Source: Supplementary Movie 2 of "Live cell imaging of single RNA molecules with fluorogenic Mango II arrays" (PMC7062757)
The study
The authors build a tandem array of 24 Mango II RNA aptamers, which bind the dye TO1-Biotin and make it fluoresce, and test it as a tag for imaging RNA in live and fixed mammalian cells, alongside the established MS2 stem-loop tag.

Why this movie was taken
It is the control for the Mango-tagged reporter. Live Cos-7 cells express a doxycycline-inducible mRNA coding for mCherry and carrying 24 MS2v5 stem-loops in place of the Mango array, with 200 nM TO1-Biotin in the medium. Red is mCherry protein, translated from the reporter mRNA, so it marks expressing cells. Green is the TO1-Biotin channel. Single panel, two colours overlaid, widefield microscope, the channels taken in alternation. 226 ms per frame, 200 frames; printed clock in min:sec, 00:00 to 00:44. Scale bar 10 µm.

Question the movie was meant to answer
What signal, if any, appears in the TO1-Biotin channel when the expressed mRNA has no Mango aptamers, where is it, and does it change over time?

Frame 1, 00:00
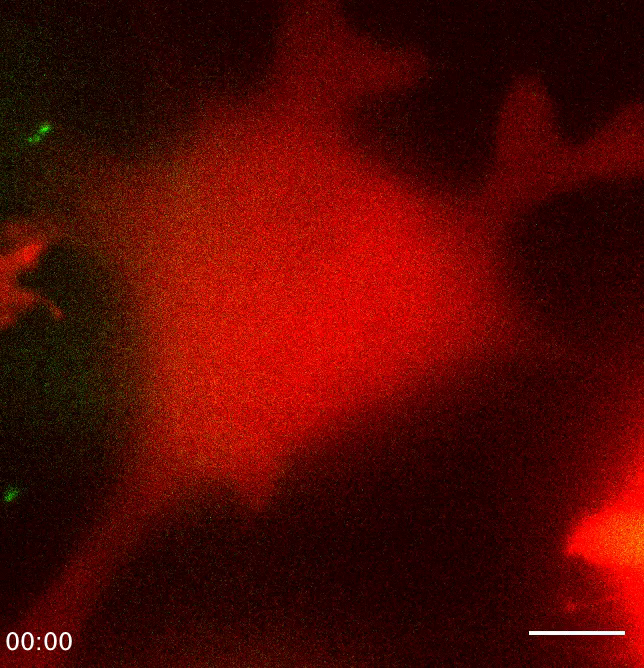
These Cos-7 cells transcribe the doxycycline-induced reporter, export the mRNA and translate it into mCherry, so the protein shows which cells make the message but not where each RNA is. TO1-Biotin enters cells and, in other work, stays nearly dark while its two ring systems rotate freely, lighting up when a Mango G-quadruplex clamps it flat. This mRNA carries MS2v5 hairpins instead, which should not hold the dye. The control therefore asks what remains: free dye, dye bound to other cellular structures, autofluorescence or leakage between channels.

The central cell has already translated plenty of reporter, since mCherry fills its body and thinner processes, and a neighbour at the edge expresses far more. Yet the central cell shows no population of TO1-Biotin foci of the kind a multi-aptamer mRNA would be expected to give, only grainy, diffuse signal and one very faint speck near its lower margin. The haze is strongest along one flank of this cell and continues beyond its border, so it is probably part cellular and part background, perhaps under uneven illumination. Two compact, irregular TO1-Biotin clusters lie outside the visible mCherry-filled cell body, perhaps dye aggregates, debris or material in non-expressing cells. The brightest neighbour also has signal in this channel, possibly mCherry leakage, autofluorescence or nonspecific dye. One frame cannot show whether any of this moves.

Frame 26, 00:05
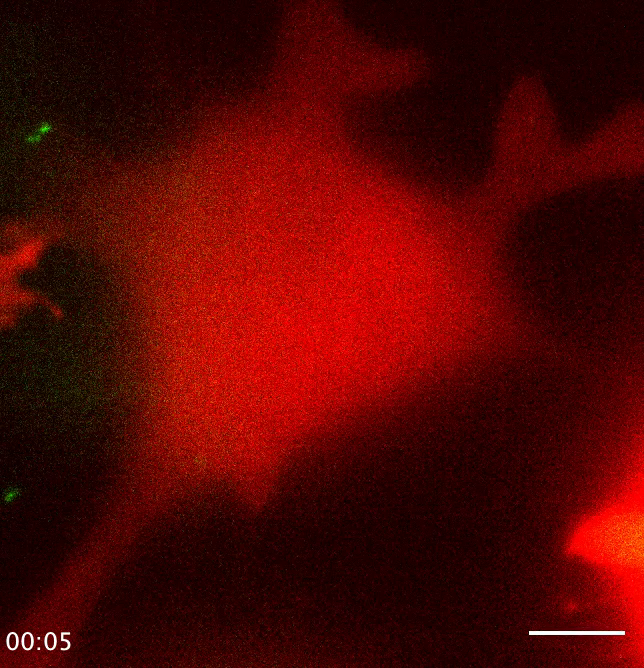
The central cell still shows no population of moving TO1-Biotin foci, although its abundant mCherry shows that the MS2v5 message is being made and translated. In fibroblasts, single cytoplasmic mRNAs diffuse at roughly 0.1 to 0.4 µm²/s [PMC4764586], enough to shift them by more than a micrometre over five seconds, so a dye-lit mRNA pool should appear as jittering, wandering points. The two TO1-Biotin clusters outside this cell instead keep their places and shapes, which fits immobile aggregates or material stuck to the glass or a dark cell better than diffusing RNA. The speck near the cell's lower margin is faint but present throughout and holds its place. It is about 1 µm across, so it is more likely dye in a vesicle or a local autofluorescent body than one mRNA.

The diffuse TO1-Biotin haze loses about a fifth of its brightness, but all of that happens between the first and second frames, after which it stays level. Ordinary bleaching should have continued, and the clusters do not share the drop. It could be a very fast-fading diffuse component or an effect of how the first frame was recorded or encoded. The mCherry pattern is steady, as expected: synthesis and chromophore maturation take minutes, far longer than this interval.

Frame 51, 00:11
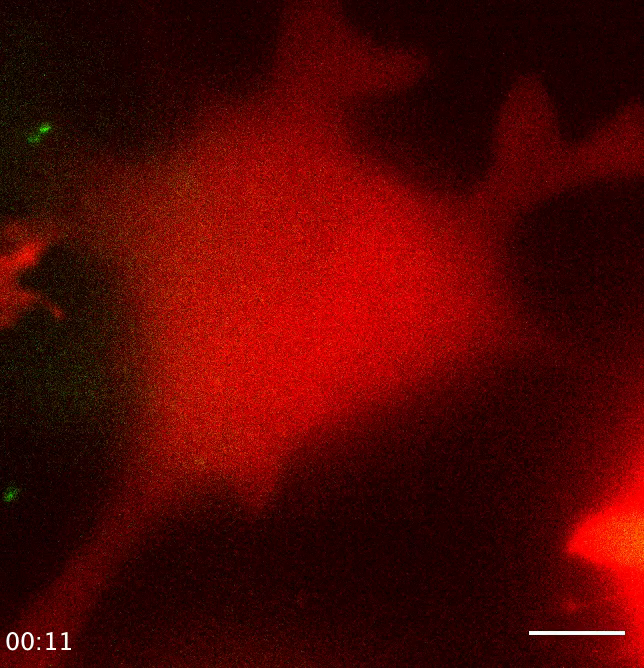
The central cell keeps its mCherry distribution but loses one or two per cent of its brightness, and the dimming reaches its processes as well as its body. Photobleaching is the likely cause: mCherry turns over in many hours, so degradation could not show in six seconds, and a change in cell shape or focus should have altered the outline, which holds. The core of the bright neighbour is too saturated to compare, but its less bright flank dims by a similar fraction, as expected if all cells bleach under the same light.

The TO1-Biotin channel still shows no discrete foci appearing, wandering or merging inside the expressing cell; its grain changes from frame to frame without any mobile spot that can be followed. Ongoing translation of the MS2v5 message therefore brings no detectable dye-lit RNA. The faint speck at the lower margin remains in place at the same brightness, which argues against a freely diffusing mRNP but does not identify it. Both clusters outside the cell also stay put and neither dims measurably, and the haze is level, so the dye channel shows little or no bleaching while mCherry fades.

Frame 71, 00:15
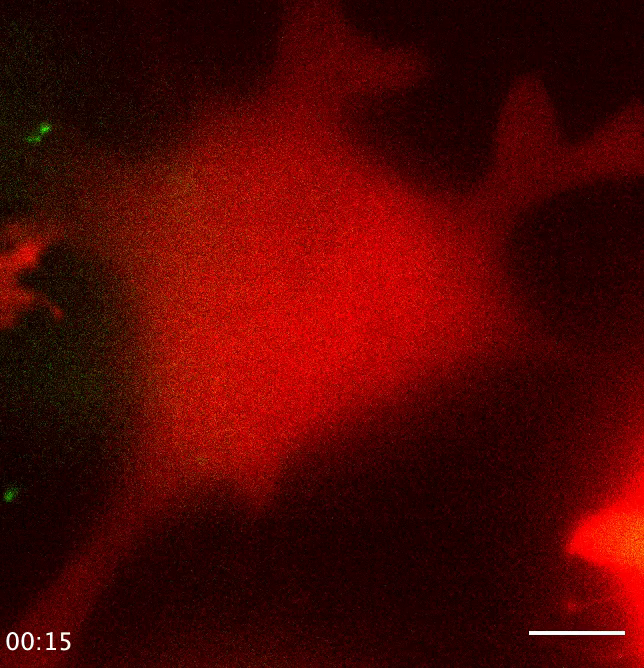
The expressing cell still yields no TO1-Biotin foci that persist or wander over these four seconds, so its MS2v5 message continues to give no detectable dye-lit mRNA. No compact bright spot suggests a labelled transcription site either, although the nucleus cannot be outlined here: mCherry, at about 27 kDa, is small enough to pass nuclear pores and fills both compartments, and widefield blur adds to this.

Just before the end of the interval, the haze, both outside clusters and the bright neighbour's dye-channel signal all vanish for a single frame and return 226 ms later unchanged, while mCherry stays. Different structures in different cells cannot lose and regain dye together, so the TO1-Biotin channel is simply missing from that frame. It is a useful accident: with mCherry alone, almost nothing remains where the haze and the neighbour's glow had been, so these are recorded in the dye channel and not made by overlaying the two channels. Optical leakage of mCherry light into that channel is not excluded.

The weak, diffuse patch near the cell's upper side on the haze-facing flank and the speck at the lower margin otherwise stay in place. Dye held in membranes or vesicles, or local autofluorescence, could explain them, and neither moves like free mRNPs. mCherry dims slightly more, consistent with continued bleaching.

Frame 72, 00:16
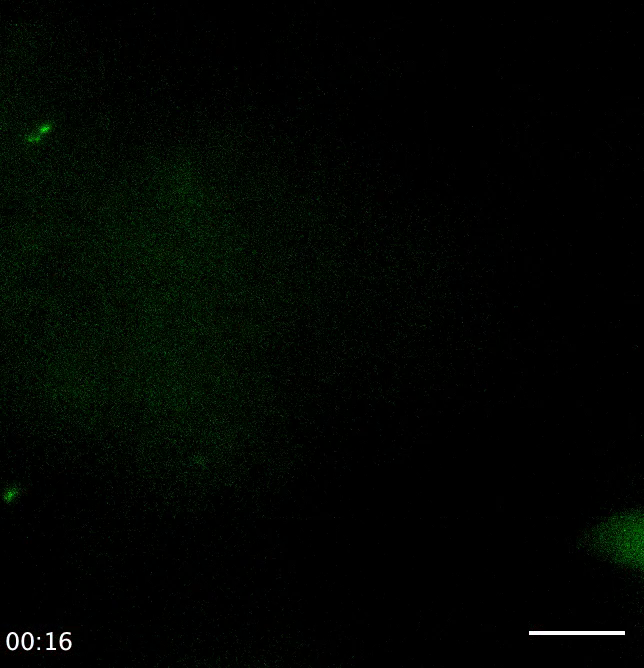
The expressing cell has not lost its reporter. mCherry vanishes at once from this cell, its neighbours and the saturated cell, from one frame to the next, 226 ms apart, which neither degradation nor leakage out of the cell could do. The mCherry channel is simply absent from this frame, so it says nothing about expression.

Without mCherry on top, the TO1-Biotin channel still shows no mRNA-like foci and no bright transcription site in the expressing cell. That strengthens the earlier reading, because mCherry could have hidden weak spots. The faint patch on the upper flank and the speck at the lower margin keep their places, as do both outside clusters.

The haze can now be seen to be partly cell-associated, since it thins near the central cell's lower and far edges, though it also spreads beyond the opposite flank. It is about four times weaker where mCherry is strongest than on the flank, so leakage alone cannot explain it; weakly fluorescent dye or autofluorescence under uneven illumination probably contributes. The brightest neighbour's diffuse signal persists without mCherry on top, so it really is in this channel, and optical leakage remains plausible there.

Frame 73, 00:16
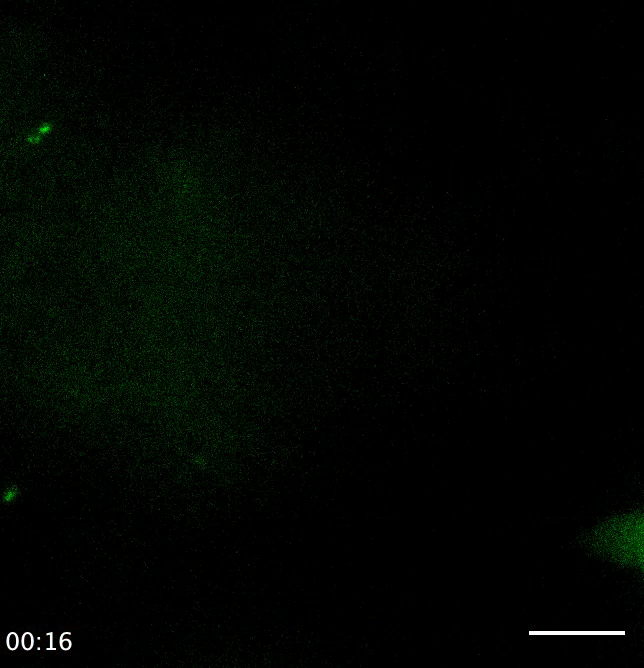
The expressing cell shows no visible change in this interval of about a quarter of a second, and the short gap makes the negative result more useful. At the diffusion rates measured for cytoplasmic mRNA in fibroblasts [PMC4764586], an mRNP would typically move only about 0.3 to 0.6 µm in this time, so a dye-lit message should reappear close to where it was. No TO1-Biotin focus in the cell body can be paired that way: the grain reshuffles almost completely, as photon and camera noise would, whereas the clusters outside the cell recur in detail. Rapidly moving or very dim RNAs could still be missed.

The patch on the upper flank, a similar broad patch lower on the haze-facing side, and the speck at the lower margin all recur through that changing noise. They are therefore probably real but weak structures, perhaps dye in membranes or autofluorescent organelles. The lower broad patch lies mostly beyond the central cell's mCherry-filled body, so it may belong to a non-expressing cell or to background. mCherry is still missing from this frame, so reporter level cannot be judged.

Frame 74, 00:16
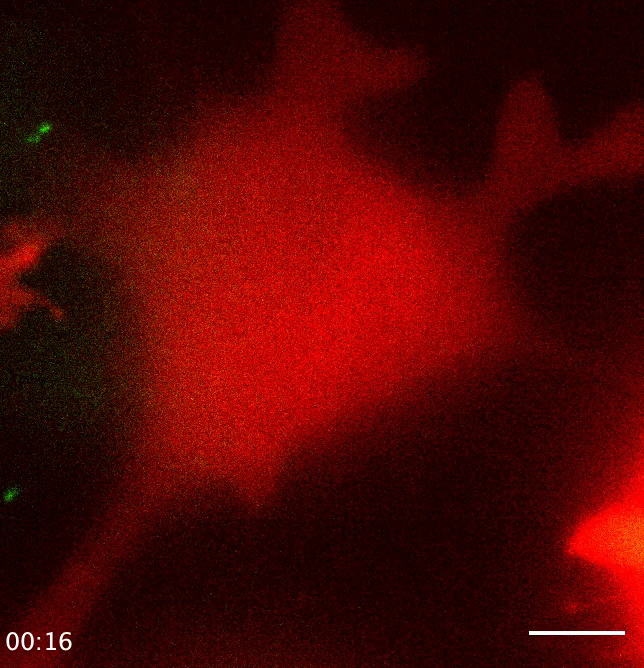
The expressing cell still holds its reporter. mCherry returns in under a second with the same outline, processes and graded distribution as before the gap, far too fast for translation and chromophore maturation to have refilled the cell. This confirms that the missing signal came from acquisition or display, not from protein loss.

With both channels visible again, TO1-Biotin and mCherry clearly do not match inside the central cell. The dye haze is strongest toward one flank and weak where mCherry peaks, which again argues against leakage as its main source and gives no sign that it follows reporter expression. The upper-flank patch overlaps this cell, unlike most of the lower broad patch. No mRNA-like foci appear, although strong mCherry could hide very weak ones, and both outside clusters stay fixed.

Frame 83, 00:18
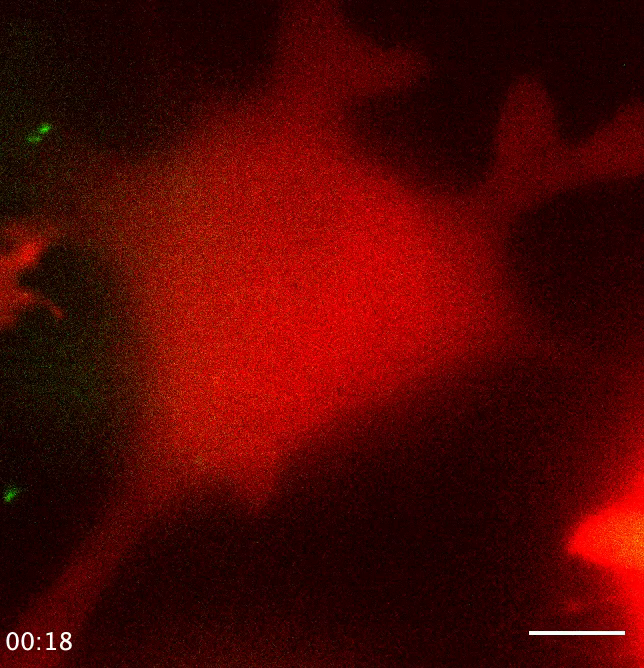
The expressing cell did not visibly change over these two seconds or so. Its TO1-Biotin signal remains a weak haze with noise-like grain, and no focus persists or travels through the cell body, so the MS2v5 message still gives no detectable dye-lit mRNA even with several closely spaced looks.

The steady mCherry gradient does not mean the protein is still. Soluble mCherry probably diffuses across many micrometres in this time, but exchange in all directions leaves the average unchanged, and the gradient mostly reflects how thick the cell is. The processes also hold their outlines, as expected if they extend or retract by only micrometres per minute, as in many cultured cells.

The upper-flank patch and the faint lower-margin speck remain in place, barely above the grain. Both outside clusters keep their positions, and their small changes in brightness and shape are no more than flicker, so they still look like immobile material rather than diffusing RNA.

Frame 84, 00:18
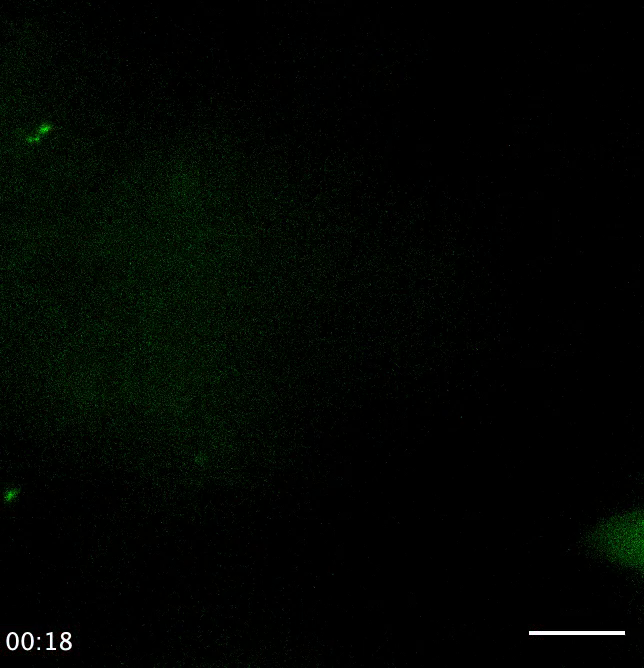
The expressing cell has not suddenly lost its reporter: mCherry drops out of every cell at once, as it did at 00:16, so its channel is again missing from this frame.

With mCherry removed, the TO1-Biotin channel shows a faint glow that tapers toward the cell's far tip and falls off near its lower edge. Part of the haze therefore does come from this cell, probably weakly fluorescent dye on membranes or other non-target sites, or autofluorescence, with perhaps a little leakage. It is still strongest on the flank and continues past the mCherry boundary, perhaps into a non-expressing cell, so it does not follow reporter level.

No population of mRNA-like foci or bright transcription site emerges. The lower-margin speck stands out as a compact spot in its old position. About 1 µm wide and nearly immobile, it is probably a dye-holding vesicle or autofluorescent lysosome, though an RNA cluster anchored in place cannot be excluded by position alone. The outside clusters also remain fixed.

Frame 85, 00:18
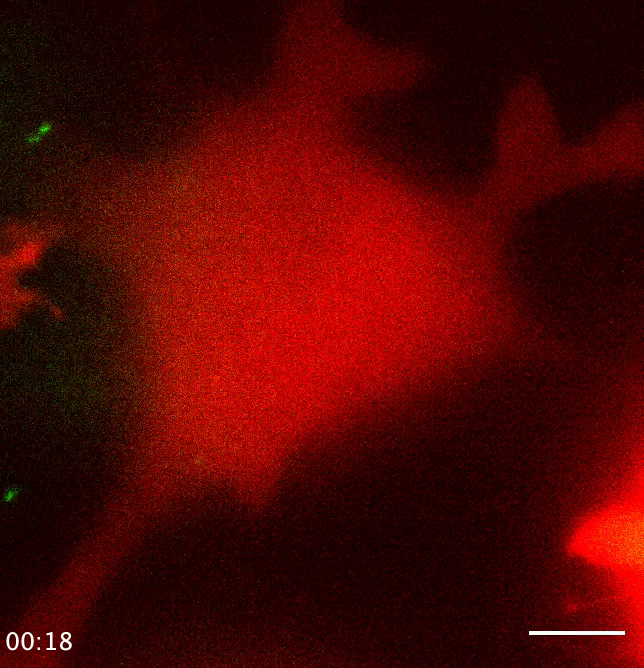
The expressing cell kept its reporter through the gap: mCherry is back in well under a second with the same outline and gradient, so the loss was again a missing channel, not a change in protein.

Pairing the two frames helps place the dye signal. The faint TO1-Biotin glow ends close to this cell's far tip and lower edge, supporting a cell-associated part, and the lower-margin speck lies just inside the mCherry-filled body. It has not moved, so a vesicle or lysosome still fits better than a diffusing mRNP. The mCherry-rich upper processes give almost no glow, perhaps because they are thin and hold few organelles, though weaker illumination could contribute. The ruffled, mCherry-bright neighbour on the haze-facing side is no brighter than its surroundings in TO1-Biotin, further evidence that the haze does not follow expression.

No mRNA-like foci appear, and both outside clusters stay fixed.

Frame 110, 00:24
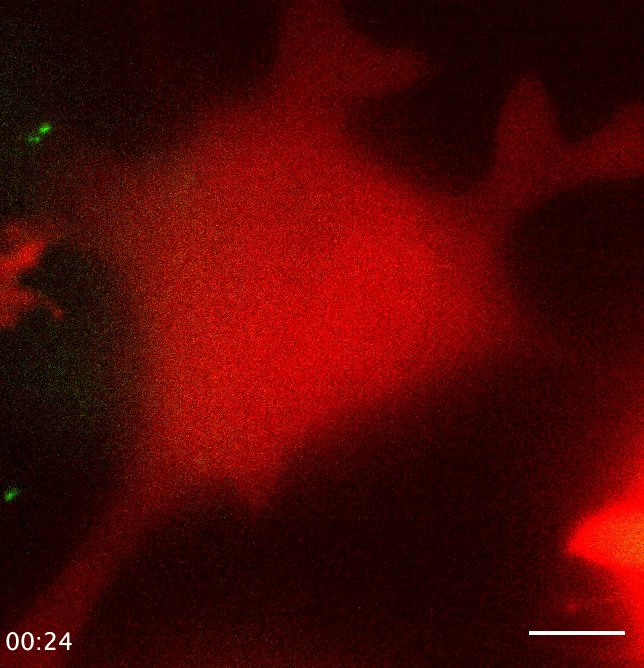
The expressing cell loses a little more mCherry brightness over these six seconds, evenly across body and processes and without any change in outline. That is probably continued bleaching, because the cell has no time to degrade a measurable share of a stable protein, and the loss is gradual, unlike the channel dropouts. One more dropout falls early in this interval, at 00:19: the TO1-Biotin channel is missing for a single frame, so the haze and both clusters vanish and return together while mCherry stays.

The TO1-Biotin signal in the cell does not build up as mCherry fades. The haze on the flank is flat, and no focus appears, persists or travels in the cell body. With 200 nM dye still in the medium, nonspecific sites in the cell are therefore not visibly accumulating fluorescent dye on this timescale, although slow uptake balanced by bleaching could look the same. The lower-margin speck stays in place at steady brightness.

Other parts of the field do shift slowly. The bright neighbour's dye-channel signal is about a tenth weaker than at the start, so its source bleaches while the central cell's haze does not. The lower outside cluster, still fixed, is nearly a fifth brighter than in the first 15 seconds, perhaps as focus creeps toward it or it takes up dye.

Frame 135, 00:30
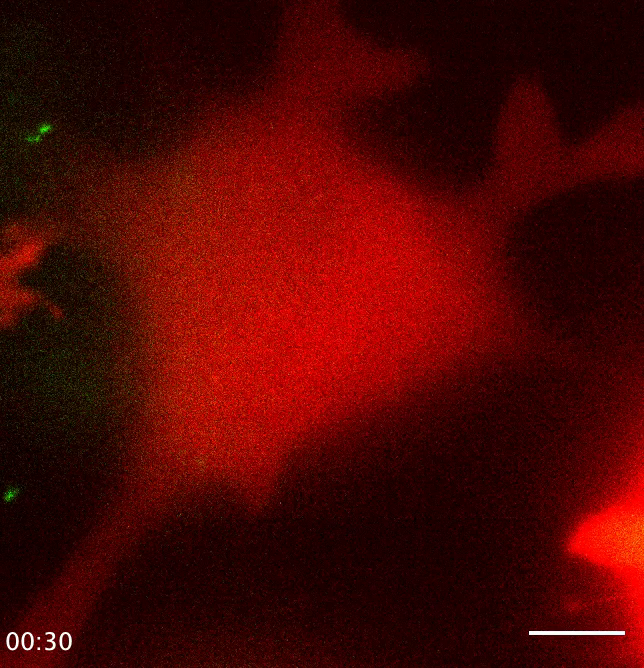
The expressing cell changed very little over these six seconds, and its MS2v5 message still produces no TO1-Biotin focus that persists or travels through the cell body. Newly made RNA would hardly alter this: in other mammalian cells, RNA polymerase II usually adds only a few kilobases per minute, so the interval mainly samples mRNA already present. That existing pool, inferred from the abundant mCherry, stays undetectable in the dye channel. This control cannot show how much dye entered the cell; that needs the matching Mango reporter.

The upper-flank patch recurs in place, and the lower-margin speck persists at the same spot and brightness, so whatever it holds is neither diffusing nor bleaching quickly. Both outside clusters remain fixed, still unlike free mRNPs. mCherry is perhaps slightly dimmer, with an unchanged outline, consistent with slow bleaching.

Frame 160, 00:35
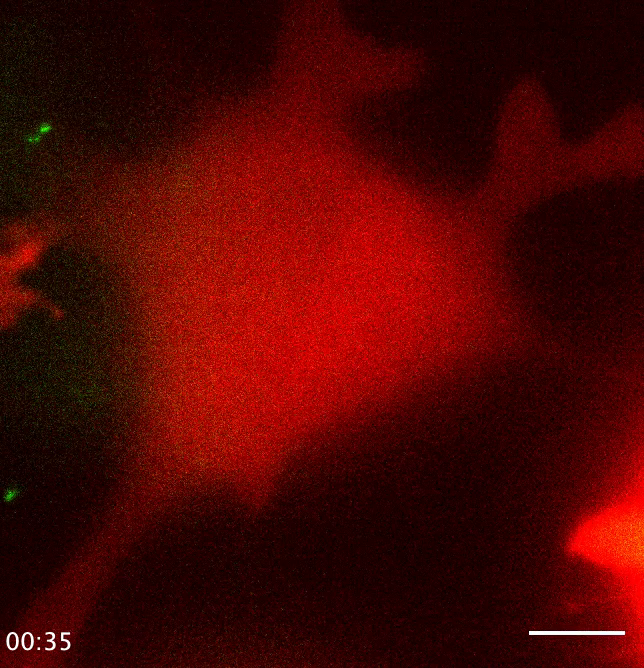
The expressing cell changes little over these five seconds, and no TO1-Biotin focus appears, persists or travels through its body. The result bears on more than the reporter mRNA. Mammalian transcripts contain many guanine-rich stretches able to form G-quadruplexes, the general fold Mango uses, and chemical probing in mouse cells found them largely unfolded [PMC7466424, PMC12909071]. Here neither these nor the MS2v5 hairpins produce detectable mRNA-like spots, as expected if bright signal needs Mango's specific dye pocket and many copies of it. Weak, dispersed binding to cellular RNA could still contribute to the haze.

The lower-margin speck stays in place throughout the interval with no loss of brightness, though mCherry on top makes it hard to see in some frames. The upper-flank patch remains faintly visible, and both outside clusters are fixed. mCherry dims slightly with its outline intact, consistent with continued bleaching.

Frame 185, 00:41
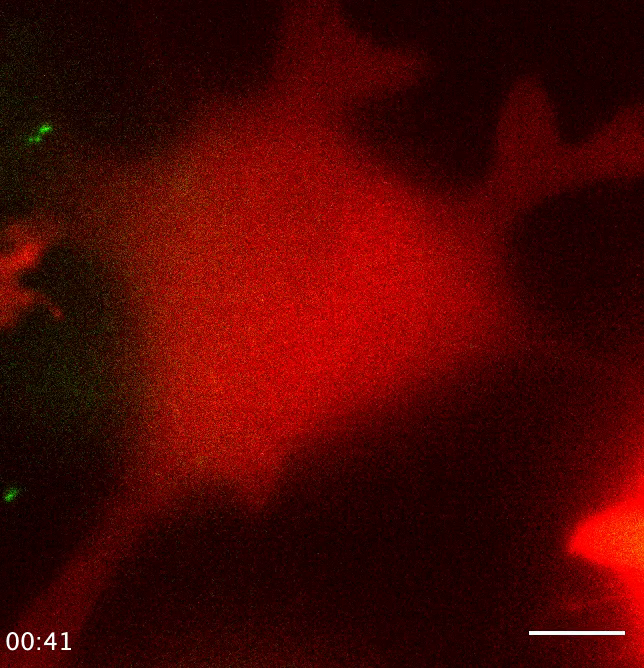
The expressing cell again shows no visible change beyond a slight further loss of mCherry, probably bleaching since its outline and processes hold. No TO1-Biotin focus appears, persists or travels through its body. Bleaching cannot easily explain this absence, because foci were already missing in the first frame and at no point did a population of spots fade away.

The two clusters outside the cell stay fixed and readily visible, so the dye channel was still collecting light late in the movie. Neither has bleached: the upper is about as bright as at the start and the lower remains roughly a fifth brighter. Densely packed or photostable fluorophores, bound dye replaced from the medium, or a slow focus drift toward them would fit. They are not a positive control for Mango, however, and may lie at a different focal height from the cytoplasm.

The upper-flank patch recurs in place within its usual flicker. The lower-margin speck is still there, unmoved and not fading, which fits a stable body such as a vesicle better than a labelled mRNP.

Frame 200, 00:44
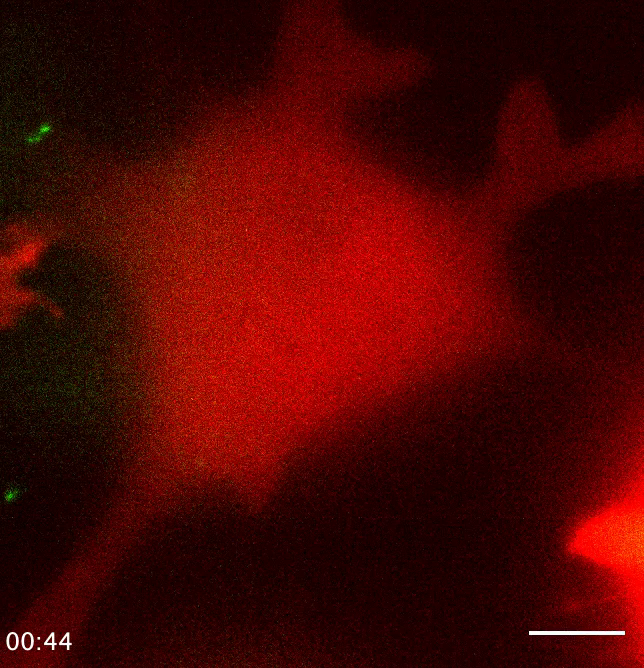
The expressing cell ends the movie as it began, full of mCherry translated from the MS2v5 message but with no population of TO1-Biotin foci moving through it. Over these three seconds its outline and processes hold, and any further mCherry dimming is slight. Since the start the cell has lost about a tenth of its mCherry brightness, consistent with bleaching.

The lower-margin speck remains within roughly 0.1 µm of where it started, whereas a freely diffusing mRNP would have wandered several micrometres. Another fleck, in the lower haze-facing part of the body, may also recur in one spot, but it barely exceeds the grain and does not travel like a free mRNP. The upper-flank patch and both outside clusters stay fixed. The bright neighbour's dye-channel signal is now about a fifth weaker than at the start, while the central cell's haze has held level since the second frame, so the two probably do not share one main source.

In this cell, then, the dye channel shows a weak, partly cell-associated haze and a few nearly immobile features, none tracking reporter expression. Bright, mobile foci in a matching Mango cell could therefore be credited to the aptamers, though one field cannot exclude rare or very dim background spots.

